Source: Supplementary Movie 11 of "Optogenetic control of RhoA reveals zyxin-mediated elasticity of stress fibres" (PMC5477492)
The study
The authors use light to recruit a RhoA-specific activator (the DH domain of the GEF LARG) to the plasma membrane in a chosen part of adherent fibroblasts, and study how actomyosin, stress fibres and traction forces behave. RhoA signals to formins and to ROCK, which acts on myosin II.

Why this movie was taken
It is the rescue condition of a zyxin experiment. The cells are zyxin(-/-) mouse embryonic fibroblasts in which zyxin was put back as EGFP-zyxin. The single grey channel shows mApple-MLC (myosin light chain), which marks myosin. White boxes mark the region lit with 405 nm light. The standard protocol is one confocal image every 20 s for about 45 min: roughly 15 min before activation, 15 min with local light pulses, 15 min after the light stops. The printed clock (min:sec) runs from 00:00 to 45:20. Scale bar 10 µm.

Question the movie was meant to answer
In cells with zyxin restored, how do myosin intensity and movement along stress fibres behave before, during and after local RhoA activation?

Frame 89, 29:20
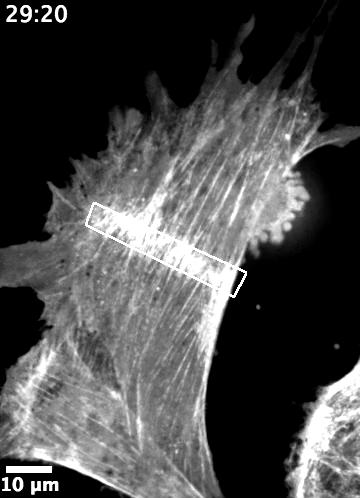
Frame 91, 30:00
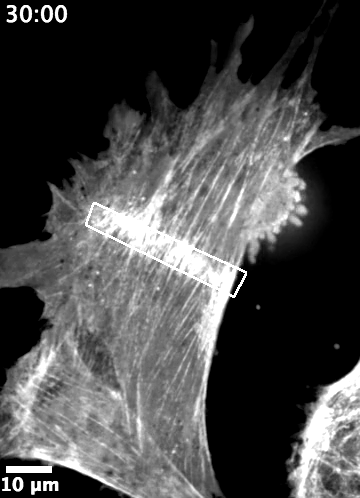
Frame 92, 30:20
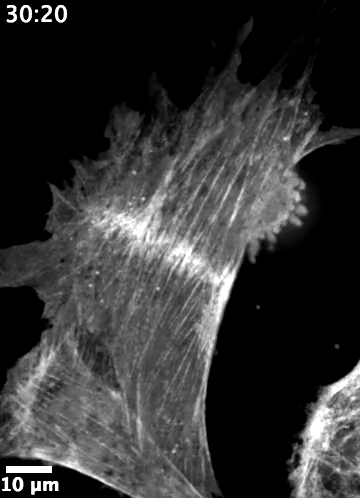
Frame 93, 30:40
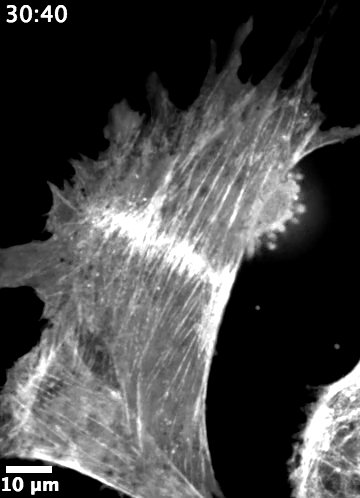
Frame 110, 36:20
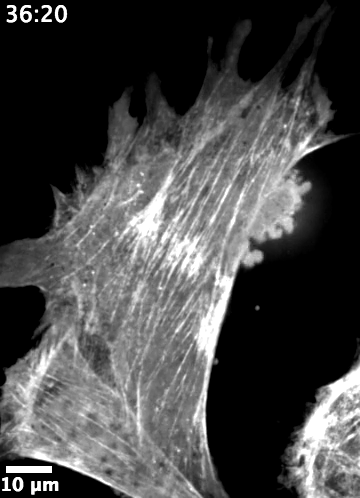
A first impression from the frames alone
A bead on the edge bundle is carried toward the strip, then returns past its light-onset position. Seen in frames: the bead creeps toward mid-cell before the light (about 2.5 µm over 15 min) and moves about 1-1.5 µm further during activation. From about 33 min it reverses and travels roughly 3 µm outward by 45:20. A free dot in the gap drifts only about 0.2-0.3 µm, so stage drift cannot explain this. These are by-eye readings. The bead ends about 1.5 µm beyond its position at light onset, near where it was at the start. Inference: if the bead is fixed to the bundle or its cortex, the lower flank does recoil along the free edge and also gives back part of its earlier centripetal creep. This qualifies the summary's view that most of the lower side does not return. Simple elastic recovery would not predict overshoot, so the edge bundle may have weakened while its lower anchor kept pulling.

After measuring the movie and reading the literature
One edge bundle slides back past its start
In one zyxin-rescued cell, a bead on the edge bundle turned round when the RhoA light stopped and travelled back about 3 µm, roughly twice as far as it had moved in during the light; why it went past its starting point is not established.

What could not be tested comes first: adhesions, traction and myosin activity are not in this movie, and everything about the overshoot rests on one bead, one bundle and one light-off event.

A small particle on the outer face of the free-edge bundle is traceable from about frame 30 to the end, with uncertain identity before that and dimming around light-off. Against a stationary dot it creeps 1.5 µm toward mid-cell in frames 31-47, moves another 1.55 µm during activation, then returns 2.95 µm. It turns at frame 93, within one or two frames of light-off, recrosses its onset position at frame 108 and ends 1.4-1.7 µm beyond. Myosin streaks just inside the edge do the same, and the tracker recovers a synthetic 3 µm shift, so the bundle moves with the bead.

This is not cell-wide. Only 3 of 121 inward-moving speckles in this cell passed their onset position by 0.5 µm (the saturated edge is mostly excluded). Fibres above the strip moved in about 5 µm and stayed. In other movies, 22 of 280 such tracks in 3T3 s4 overshot, all in one patch, where some features already drifted outward before light; in the zyxin-null movie 3 of 375 did.

Reversal itself is the source paper's main result, and this is its rescue movie. Small overshoots appear unremarked in its 3T3 plot. The panels showing this very cell would not render, so they may already show the same thing.

Why go past the start? The distal edge bundle gains myosin after light-off, 1.27 to 1.61 times the cell median, more than shortening of the stretch between bead and tip can supply: its summed excess rises from 19.1 to 30.9. The authors say they saw no such distal change. But three measurements go against reading this as the cause. The sum is flat until frame 105, well after the turn. Regions away from the strip also brighten by up to 25% in the null cell and 27% in 3T3. Signal just below the bundle falls, so material may move in from there.

The plainest account is that loss of strip contraction releases the bundle, and that its light-onset position was not a resting state, since it had already been pulled inward. Continued pull or shift of the lower end may add. Separating these needs adhesions, traction and unsaturated myosin along edge bundles in several null and rescued cells.

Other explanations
1. Pure elastic recovery to the light-onset position (10%). For: immediate reversal, larger motion near the strip. Against: return about twice the light-phase travel. Recovery of pre-light strain as well is not excluded and is part of the best explanation.
2. Active distal myosin pull carrying the bundle past onset (15%). For: late distal gain, beyond compaction, coincident with recrossing. Against: lag, similar brightening in null and 3T3, possible inflow from below.
3. Blebbing neighbour pushing (5%). For: it advances down the same edge after light-off. Against: its front is at y about 325 in frame 137, about 40 px short, and late.
4. Bead sliding, debris swap, drift or focus (5%). For: gap before frame 30, dimming at 82-105, second bulge at 81-85. Against: smooth track, free dot, co-moving streaks.
Tail re-spreading (new protrusion after about frame 122) could add to the last part but follows most of the return (about 5%).

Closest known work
PMC5477492 (opened) is nearest: same movie, same reversal, small overshoots plotted in 3T3. Left as new: a 1.4-1.7 µm excursion past onset along one free-edge bundle, followed with an external marker, and a late distal myosin gain there.
PMC9989885 (opened, passages): strain energy returns to baseline with near-perfect precision after optogenetic Rho activation; force, not bundle position.
PMC5299216 (opened, passages): surface beads ride retrograde actin flow in 3T3 lamellipodia; no RhoA control, no reversal.
PMC5309899 and PMC4559901: abstracts only. No overshoot paper found in checks (titles and abstracts only).

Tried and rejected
Stage drift: too small. Global dimming at frame 92 (median 128 to 89): one frame, replaced in kymograph tracking. Second free dot dropped. Template tracks nearest the edge at y=385-400 gave impossible values and were not used; edge-distance bins of 2-9 tracks were not used. Symmetric recoil rejected: 102 tracks above the strip moved in a median 5.0 µm and did not return (R -0.37). Distal myosin gain as trigger rejected: it lags the turn by about 12 frames or more. Compaction alone as source of the gain not supported. My earlier statement that 3T3 s4 gave no repeat is corrected: a small patch does overshoot.

